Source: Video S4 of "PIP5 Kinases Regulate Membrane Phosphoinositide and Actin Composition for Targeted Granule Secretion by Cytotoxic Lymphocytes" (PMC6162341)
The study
The authors film mouse OT-I cytotoxic T lymphocytes (CTLs) meeting peptide-pulsed EL4 target cells, to follow membrane lipids, the lipid kinase PIP5K and F-actin at the contact (immunological synapse).

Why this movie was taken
It tests what happens when PIP5Kβ carries a Lyn palmitoylation tag meant to hold it at the plasma membrane. Video S4 has two parts: A, kinase-active mPIP5Kβ; B, kinase-inactive mPIP5Kβ-K138A. The first and last frames show different cells, so the file probably joins A then B, with the clock restarting; this order is inferred, not labelled. Green: EGFP-tagged PIP5Kβ construct. Red: Lifeact-mApple (F-actin). Blue: target cells (farnesyl-TagBFP2). Left panel merged, middle green, right red. Spinning-disc confocal at 37°C, z-stacks every 12 s. Printed clock (min:s) reads 0:00 in the first frame and 9:59.6 in the last. Scale bar 3 µm.

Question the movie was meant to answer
In CTLs touching a target, where are the tagged kinase and F-actin over time, and does this differ between the active and inactive kinase?

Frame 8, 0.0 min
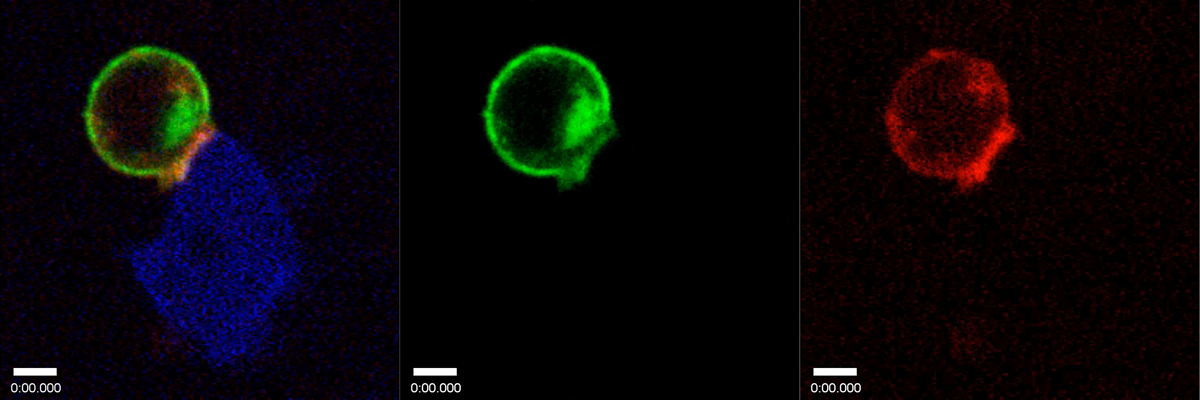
A cytotoxic T lymphocyte is pressed against an EL4 target whose peptide-loaded MHC its T cell receptor can recognise. In CTLs generally, recognition first drives actin polymerisation at the contact. Within about a minute, actin clears from the centre into an outer ring, while the centrosome starts its move from the rear and reaches the synapse about 6 min after contact on average (PMC4448150). PIP5 kinases make PI(4,5)P2, which supports cortical actin, and known work shows this lipid falling at the synapse as the kinases leave (PMC6470250). The experiment asks whether a Lyn-tagged kinase, held by acyl anchors rather than mainly by membrane charge, stays there and keeps actin in place, and whether that requires catalysis.

The synapse is actin-rich: Lifeact along the whole interface is about twice as bright as on the free cortex and fills small flared edges spreading over the target, with no actin-free centre. Tagged PIP5Kβ lines the free plasma membrane and reaches the contact, but there it is only about 0.6 times as bright, so actin enrichment goes with less kinase, not more. A bright internal pool of kinase lies just behind the interface, probably Golgi or recycling endosomes, where palmitoylated proteins are processed and sorted. Thick actin and flared edges suggest a young contact, but membranes this close to it suggest an older one, so its age is uncertain.

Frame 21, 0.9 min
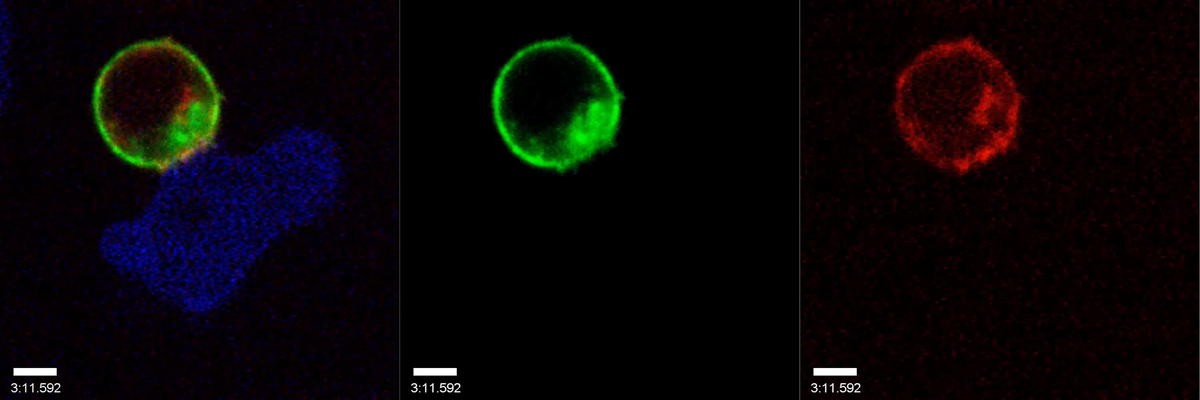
By the printed clock, 3:12 has passed, and the CTL has moved from spreading over its target to a calmer synapse. Over the first two minutes the thick Lifeact band fades from about 2.2 to 1.2 times the free cortex and the flared edges retract, probably because Arp2/3-driven polymerisation falls after the initial receptor burst. The free cortex keeps its Lifeact, so bleaching alone does not explain the loss. The thinning then stops and partly reverses: from about 2:24 Lifeact at the contact climbs back to around 1.6 times the cortex at 3:12, without a cleared centre. The contact thus dips close to cortical level, but actin rebuilds instead of giving way to a central hole.

The internal kinase pool shifts from just behind the interface to lie against it by about 1:36 and stays there, strengthening the case that Golgi or recycling endosomes are docking with the centrosome. A Lifeact patch beside the pool may be actin on these membranes. Tagged kinase persists around the free membrane and is still somewhat weaker along the contact, though the adjoining pool now blurs its level there. The target changes shape and extends a broad lobe, but shows no clear sign of death.

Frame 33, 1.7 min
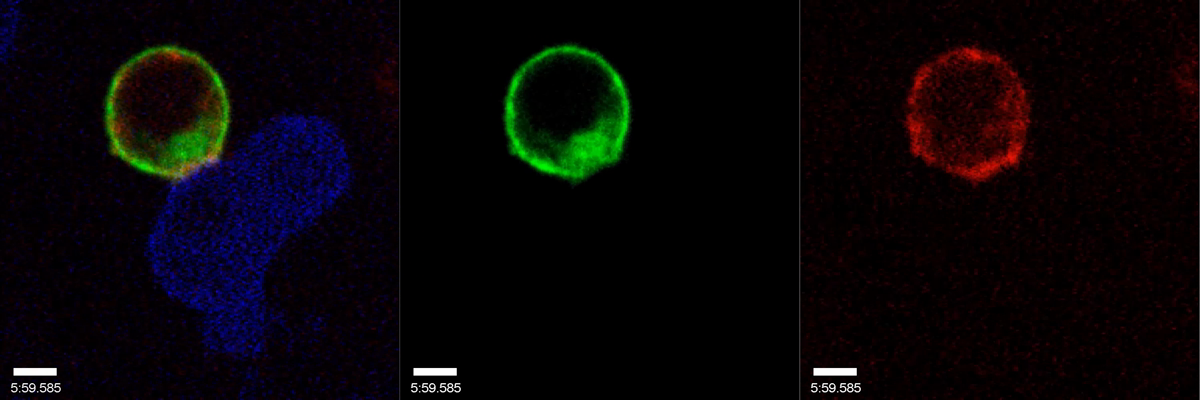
The CTL has settled into a stable docked synapse with actin across it: at 6:00 Lifeact lines the whole contact at about 1.6 times the level on the free cortex, and it stays near 1.5 to 1.8 times from 3:36 onward. In other CTLs the centre empties within about a minute of contact (PMC4448150). Actin here is therefore what continued PI(4,5)P2 synthesis by anchored kinase would predict. However, first contact was not filmed, and actin normally recovers across the synapse once secretion is over (PMC4448150), so this could also be actin returning after an earlier clearance. One cell cannot show that catalysis is the cause.

The internal kinase pool stays against the interface throughout, so the Golgi or endosomal membranes probably remain polarised even with actin present. Whether granules can secrete through that actin is not visible. Tagged kinase still lines the free membrane and continues into the contact, although the pool blurs its level there. The Lifeact patch beside the pool is much fainter by 3:36, making a lasting actin coat on it less likely.

The target withdraws one lobe and, from about 4:00, pushes out a process away from the synapse. This looks like its own motility; it shows no blebbing or collapse.

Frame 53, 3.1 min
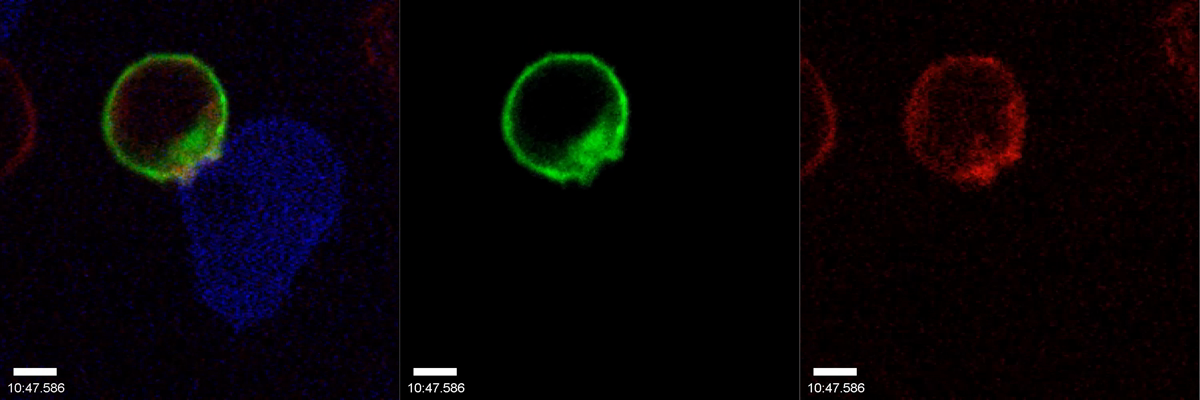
The CTL keeps a long-lived synapse that still has its actin nearly eleven minutes after the clock started. Lifeact along the contact rises and falls in small patches, but no frame shows a lasting empty centre. At 10:48 it is strongest at the contact while the free cortex is dimmer. The interface has turned uneven there, with short kinase- and Lifeact-bearing projections against the target, so actin is probably still turning over and pushing rather than being a static leftover. This shape appears only in the last frame and may be transient.

The kinase pool stays docked behind the contact, and the free membrane keeps its tagged kinase. Durable membrane anchoring and retained actin thus go together, though only the K138A comparison can test whether catalysis matters.

The target gradually draws in its bent lobe and distal process, becoming a compact teardrop by about 10:00. Without blebbing, this reads as continued shape change rather than clear death.

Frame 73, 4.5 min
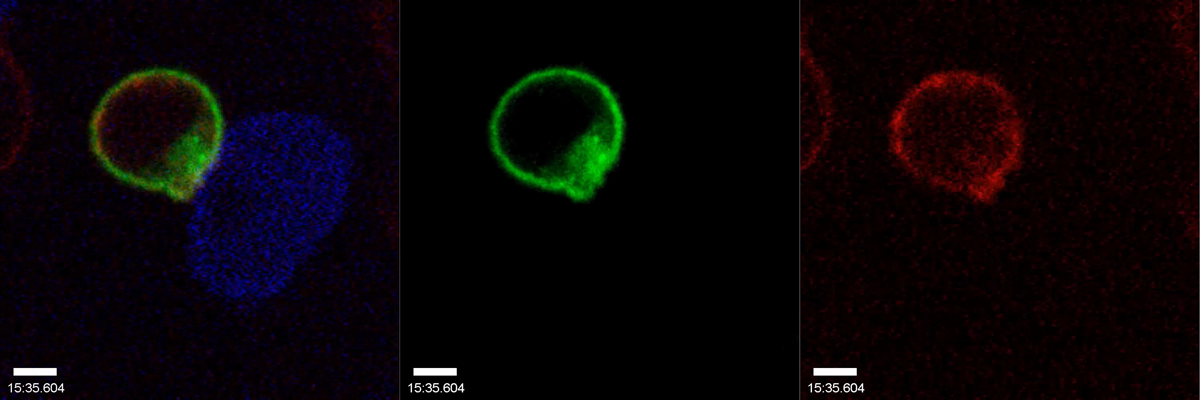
The synapse is in a maintenance phase: the CTL stays attached and polarised while small areas of its edge keep remodelling. The projections of 10:48 mostly flatten by about 12:00, so they were transient. From about 12:24 a small protrusion carrying kinase and Lifeact sits at the contact margin, changing shape up to 15:36, probably through local bursts of polymerisation.

Lifeact along the contact swings between about 1.2 and 1.8 times the free cortex. It is strong at 11:36 and 13:12, but by 15:36 it is brightest in the marginal protrusion, and the rest of the interface is little brighter than the free cortex. Actin enrichment has therefore weakened without a clear lasting central hole; as it has dipped and recovered before, this may be just fluctuation.

The kinase pool remains docked, and the contact membrane beside it is now at least as bright in tagged kinase as the free membrane, so the weaker actin enrichment does not reflect visible kinase loss. The target draws in its tapered end and rounds into an oval, with no blebbing, so death is still not evident.

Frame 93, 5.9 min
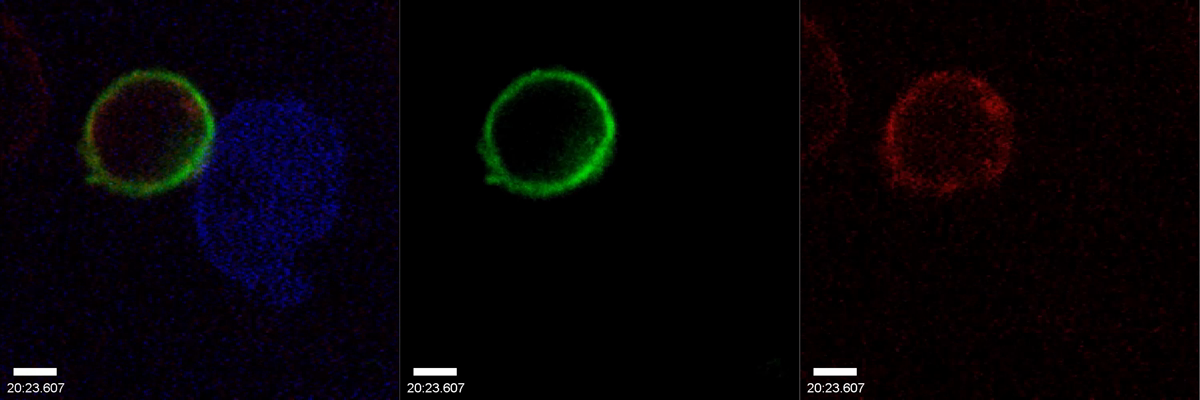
The CTL loses its synaptic actin quite suddenly, while staying attached. Lifeact at the contact first recovers to about 1.6 times the free cortex by 17:36, then falls to about 1.2 times at 18:00, cortical level by 18:24, and below it from 18:48, near 0.8 times at 20:24. The free cortex dims far less, so bleaching does not explain the fall. It happens at the margins as well as the centre, without a bright outer ring, so it looks like a late loss of enrichment rather than classical central clearance.

The kinase pool thins over the same period: it is compact against the contact until about 17:36, spreads and dims from 18:00, and leaves only a faint haze behind the target-facing membrane at 20:24. The Golgi or endosomal membranes have probably dispersed or moved back, although a rotating cell or focus change could carry them out of the imaged plane; the outline is also blurrier. The marginal protrusion flattens by 17:36 and the contact side becomes smoothly convex, as expected if actin pushing weakens.

Tagged kinase stays along the target-facing membrane, now about 1.5 times as bright as on the free membrane. Retained kinase alone therefore does not keep actin enriched indefinitely. By 20:24 Lifeact is patchy, brightest near one shoulder of the contact, and small kinase-bearing projections appear on the opposite side. The target extends a lobe away from the CTL again, without blebbing.

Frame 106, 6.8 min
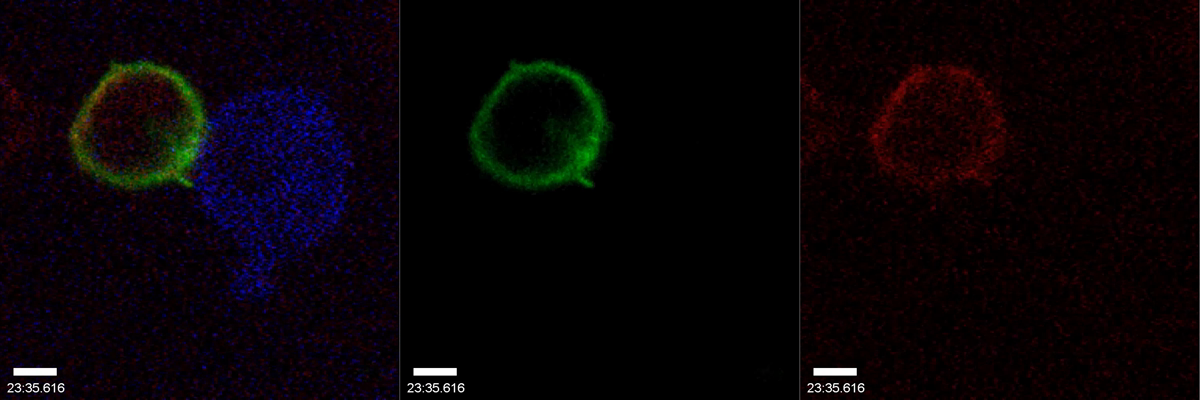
The CTL keeps its contact and partly regains its internal polarity. From about 21:12 the faint kinase haze behind the interface becomes a broader, clearer pool relative to the dimming membrane, most distinct at 22:24 to 22:48 and still there at 23:36. The Golgi or endosomal membranes had therefore probably tilted partly out of the imaged plane or loosened briefly, rather than leaving the synapse. The pool is more diffuse than the earlier compact one.

Actin does not recover with it. Apart from a brief patch at 21:12, Lifeact at the contact stays at or below the level of the free cortex, and by 23:36 it is about three-quarters of it, while tagged kinase remains along the target-facing membrane. Overall Lifeact signal is also weak, probably partly from bleaching, so this is not good evidence for active clearance. Kinase retention and actin enrichment remain uncoupled.

The projections opposite the target retract by 21:36, and a thin kinase-bearing spike appears at the contact margin at 23:36. The target narrows its lobe into a tail, still without blebbing.

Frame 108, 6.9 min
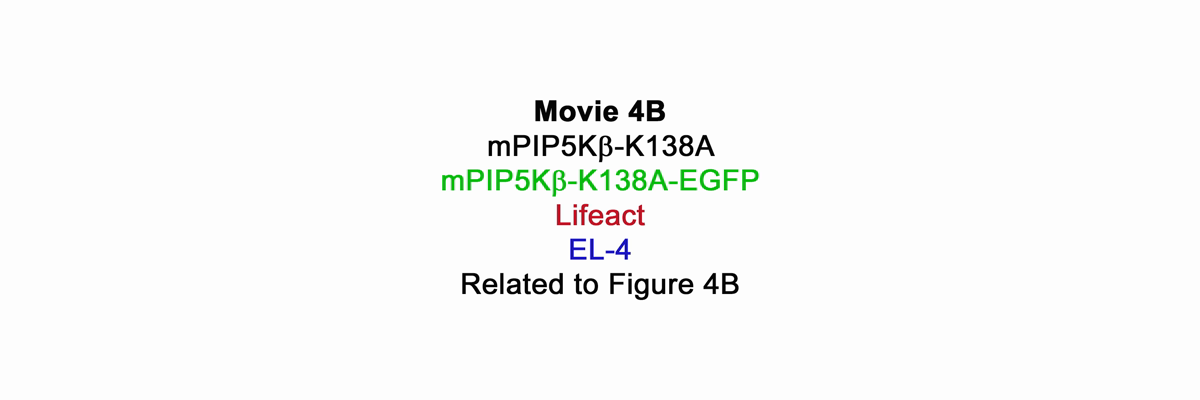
No cell is visible here: a title card ends the first CTL's record and introduces part B, the kinase-inactive K138A construct. This confirms the inferred order, so the cell followed so far carried active kinase. It was last seen at 23:36 still attached to an intact target, so its final outcome is unknown.

The K138A change replaces a lysine needed for catalysis, so the protein should keep its Lyn anchor and reach the plasma membrane without making PI(4,5)P2. If continued lipid synthesis kept actin at the first synapse, the next CTL should hold its kinase at the contact yet clear Lifeact from the centre within a minute or two. If actin also persists there, anchoring, overexpression or cell-to-cell variation would explain it better. PIP5Ks can dimerise, so the inactive protein might also affect endogenous kinase. One cell per construct can illustrate the difference but not prove it.

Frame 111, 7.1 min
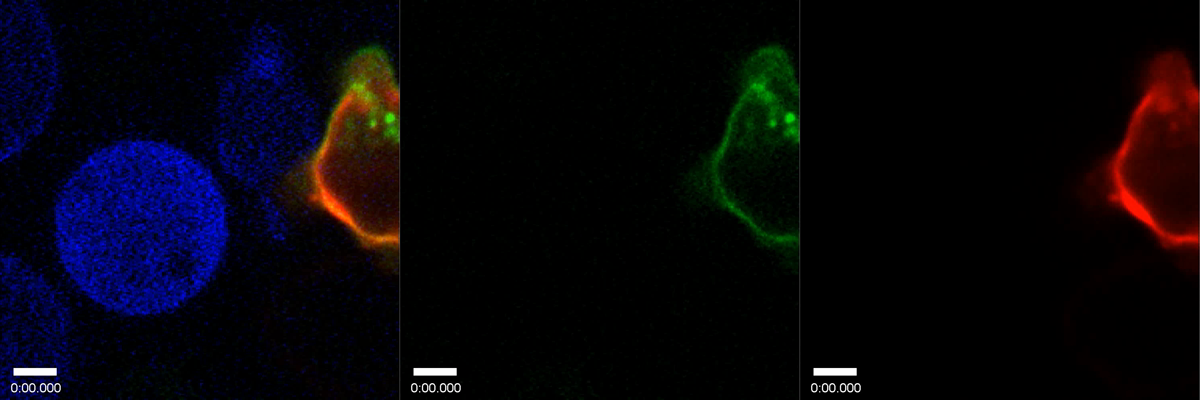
The CTL carrying inactive kinase seems to be at an earlier stage than the first cell: it is at the edge of the field with a strong actin cortex and is searching for, or only just touching, a target. Lifeact is strong along the side facing the EL4 cells, and a faint veil reaches toward them, probably a thin protrusion partly out of plane. A dim target lies beside the CTL, but no flattened interface shows that a synapse has formed.

K138A lines the plasma membrane, as expected if the Lyn anchor works without catalysis. The cell's own PIP5Ks presumably still supply PI(4,5)P2, so a normal cortex here is no surprise; the test is whether actin clears after engagement. Bright kinase puncta, probably endosomal or Golgi membranes, sit toward one flank behind a blunt protrusion, with no docking at a contact. The large round target is smooth and apparently unengaged.

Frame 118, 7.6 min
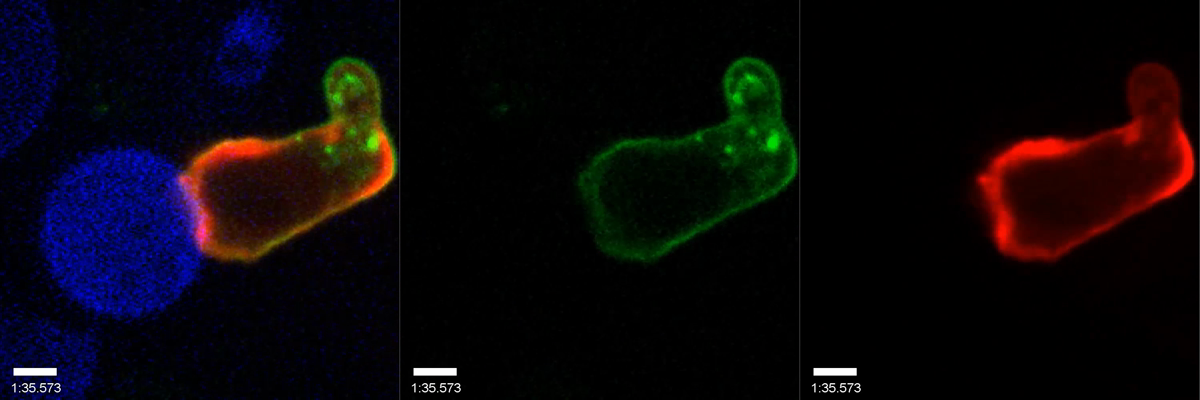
The CTL has found and engaged the large round target, turning from a migrating cell into one forming a synapse. By 0:24 it pushes out a ruffled, Lifeact-rich leading edge; by 1:12 this reaches the target with a broad, irregular front, and by 1:36 the front has flattened into an interface. The fast spreading is probably Arp2/3-driven, boosted by receptor signalling. Lifeact still spans the contact, uneven but without an empty centre, which is expected so early and does not yet test catalysis.

The blunt protrusion I noted earlier now reads as the uropod, the trailing tail of a crawling T cell. Kinase-bearing puncta remain in and near it, opposite the target, so these membranes have not yet polarised to the synapse.

K138A outlines the whole cell but is dimmer at the contact than around the rear. It was already faint in the advancing edge before contact, so this probably reflects migratory polarity, not synaptic loss.

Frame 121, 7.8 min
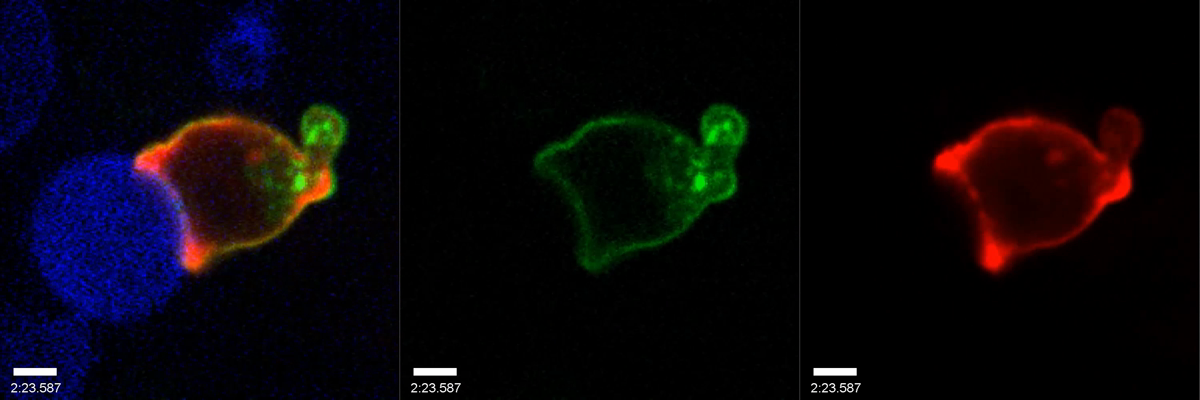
The CTL has formed a mature-looking synapse, with actin cleared from its centre about a minute after contact. By 2:23 the broad front has spread into a cup around the target, and Lifeact is concentrated in two thick flanges at its margins, the outer actin ring cut in section. Between them, over some 3 µm, only a thin, dim, broken line remains. The free cortex keeps its Lifeact, so this is local depletion, probably falling polymerisation and filament disassembly at the centre while Arp2/3 still drives the edge.

K138A remains as a continuous line along the clearing contact. It is only about 0.6 times as bright as on the cell's sides, but it was equally low there at 1:36 when actin filled the contact, so kinase loss does not explain the clearing. An anchored protein without catalysis thus fails to hold actin here, unlike in the first cell, as the lipid-synthesis model predicts; persistence still needs checking.

The cell body shortens and rounds and the uropod shrinks, as migration gives way to adhesion. The kinase-bearing puncta stay at the rear, with a haze extending forward, so actin has cleared before these membranes dock.

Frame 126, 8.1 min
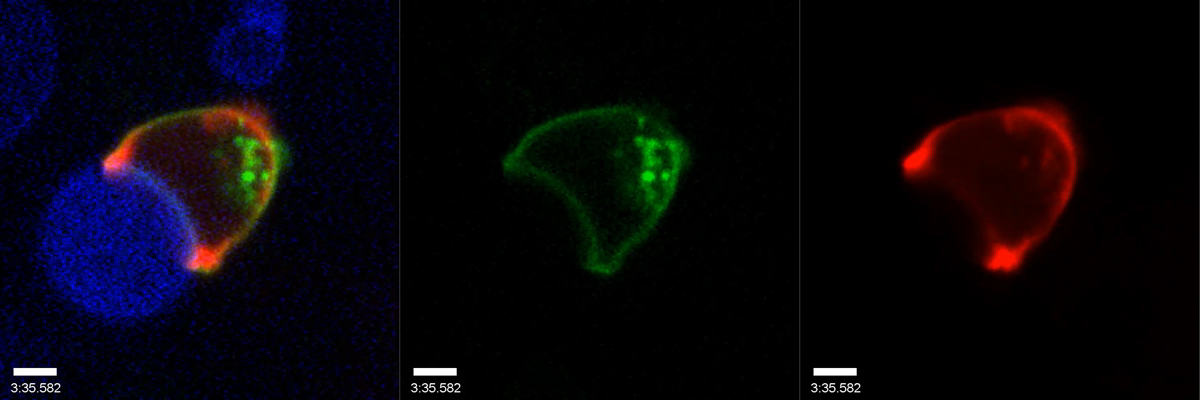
The CTL deepens and widens its actin clearance, now more than a minute after its centre first emptied, which answers the persistence question so far. The actin-poor zone grows from about 3 µm across at 2:23 to about 8 µm at 3:35, while the broken Lifeact line across it fades further by 2:47 and is only slightly above the cytoplasm at 3:35. Two compact, bright foci remain at the margins. The rear cortex keeps its Lifeact, so bleaching cannot explain the central loss; polymerisation is probably restricted to the outer ring, which moves outward as the cell spreads, while central filaments disassemble.

K138A still lines the cleared membrane continuously, at an unchanged level, so the anchored protein stays without holding actin there. This strengthens the contrast with the active-kinase cell, although it remains one cell of each.

The uropod shrinks to a round knob by 2:47 and is gone from view by 3:35, leaving a smooth, rounded back as migratory polarity collapses. The kinase-bearing puncta cluster at this rear side, so these membranes still have not docked, and actin clearance does not depend on their arrival. The target stays round and smooth.

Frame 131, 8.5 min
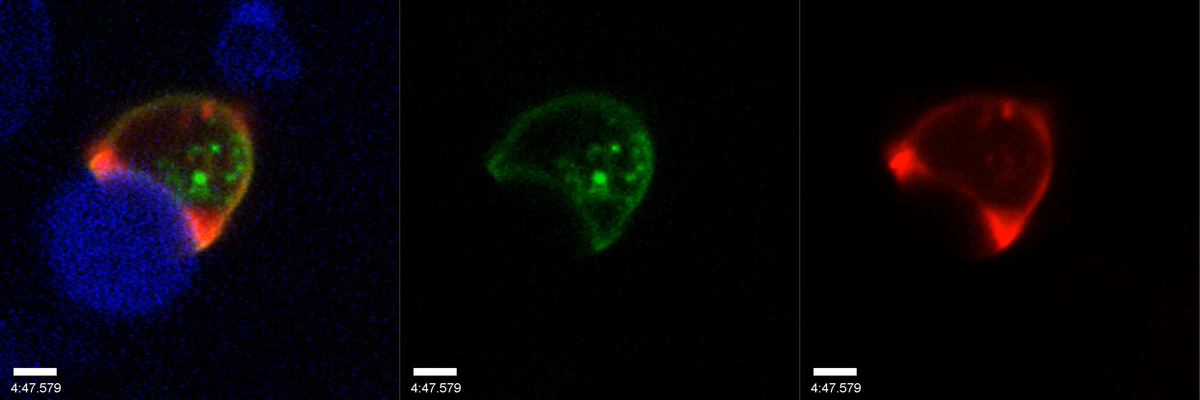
The CTL now brings its internal membranes towards the synapse it has already cleared, so polarisation follows actin clearance by a minute or more. By 3:59 the kinase-bearing puncta have left their tight rear cluster and spread through the cytoplasm, some reaching within a micrometre or two of the contact. At 4:47 the brightest punctum and a surrounding haze lie nearer the target, while others remain at the rear. This fits endosomes or Golgi elements carried inward on microtubules as the centrosome moves up, though the centrosome is unlabelled and docking looks incomplete.

Lifeact stays concentrated at the two margins, and one of these thickens into a wedge, probably from continued polymerisation in the outer ring. Only a faint line crosses the centre, so clearance holds beyond two minutes, but the actin-poor zone narrows from about 8 µm at 3:35 to about 5.5 µm at 4:47. Either the ring is starting to close inward, or the plane is drifting toward its edge. The free cortex also dims, and its blurrier outline in both channels suggests some focus change or bleaching. K138A still traces the contact at much the same brightness, even as the cell's sides dim. The target remains round, without blebbing.

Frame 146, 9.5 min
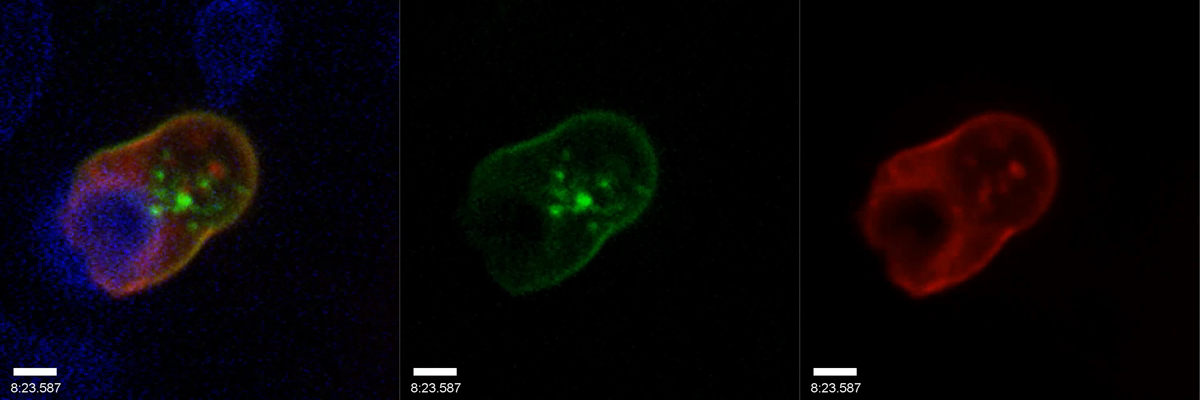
The CTL's open synapse narrows as thin sheets spread around the target, while its internal membranes come right up to it. Until about 6:23, Lifeact stays concentrated in the two marginal wedges, which grow and converge: the actin-poor zone between them shrinks from about 5.5 µm at 4:47 to about 2 µm at 6:23, with only a thin line across it. By 7:11 the wedges have broadened and dimmed into flanges extending along the target's sides, and a waist marks them off from the rounded cell body. By 8:23 they surround an actin-poor hole over the target.

The narrowing could be actin closing in from the ring, as in recovery. However, the target's outline also shrinks and blurs, so a rising CTL or tilting synapse that brings the ring's edge into the plane explains it equally well. A gap of 2 to 3 µm lasts to at least 7:35; the later overlap makes the centre harder to judge.

Several kinase-bearing puncta come within about a micrometre of the contact at 5:11 to 6:00, in the actin-poor gap itself, and stay there, so docking now looks more convincing. K138A outlines the body but is faint over the flanges, leaving its level at the synaptic membrane uncertain. The target becomes dimmer, without clear blebbing.

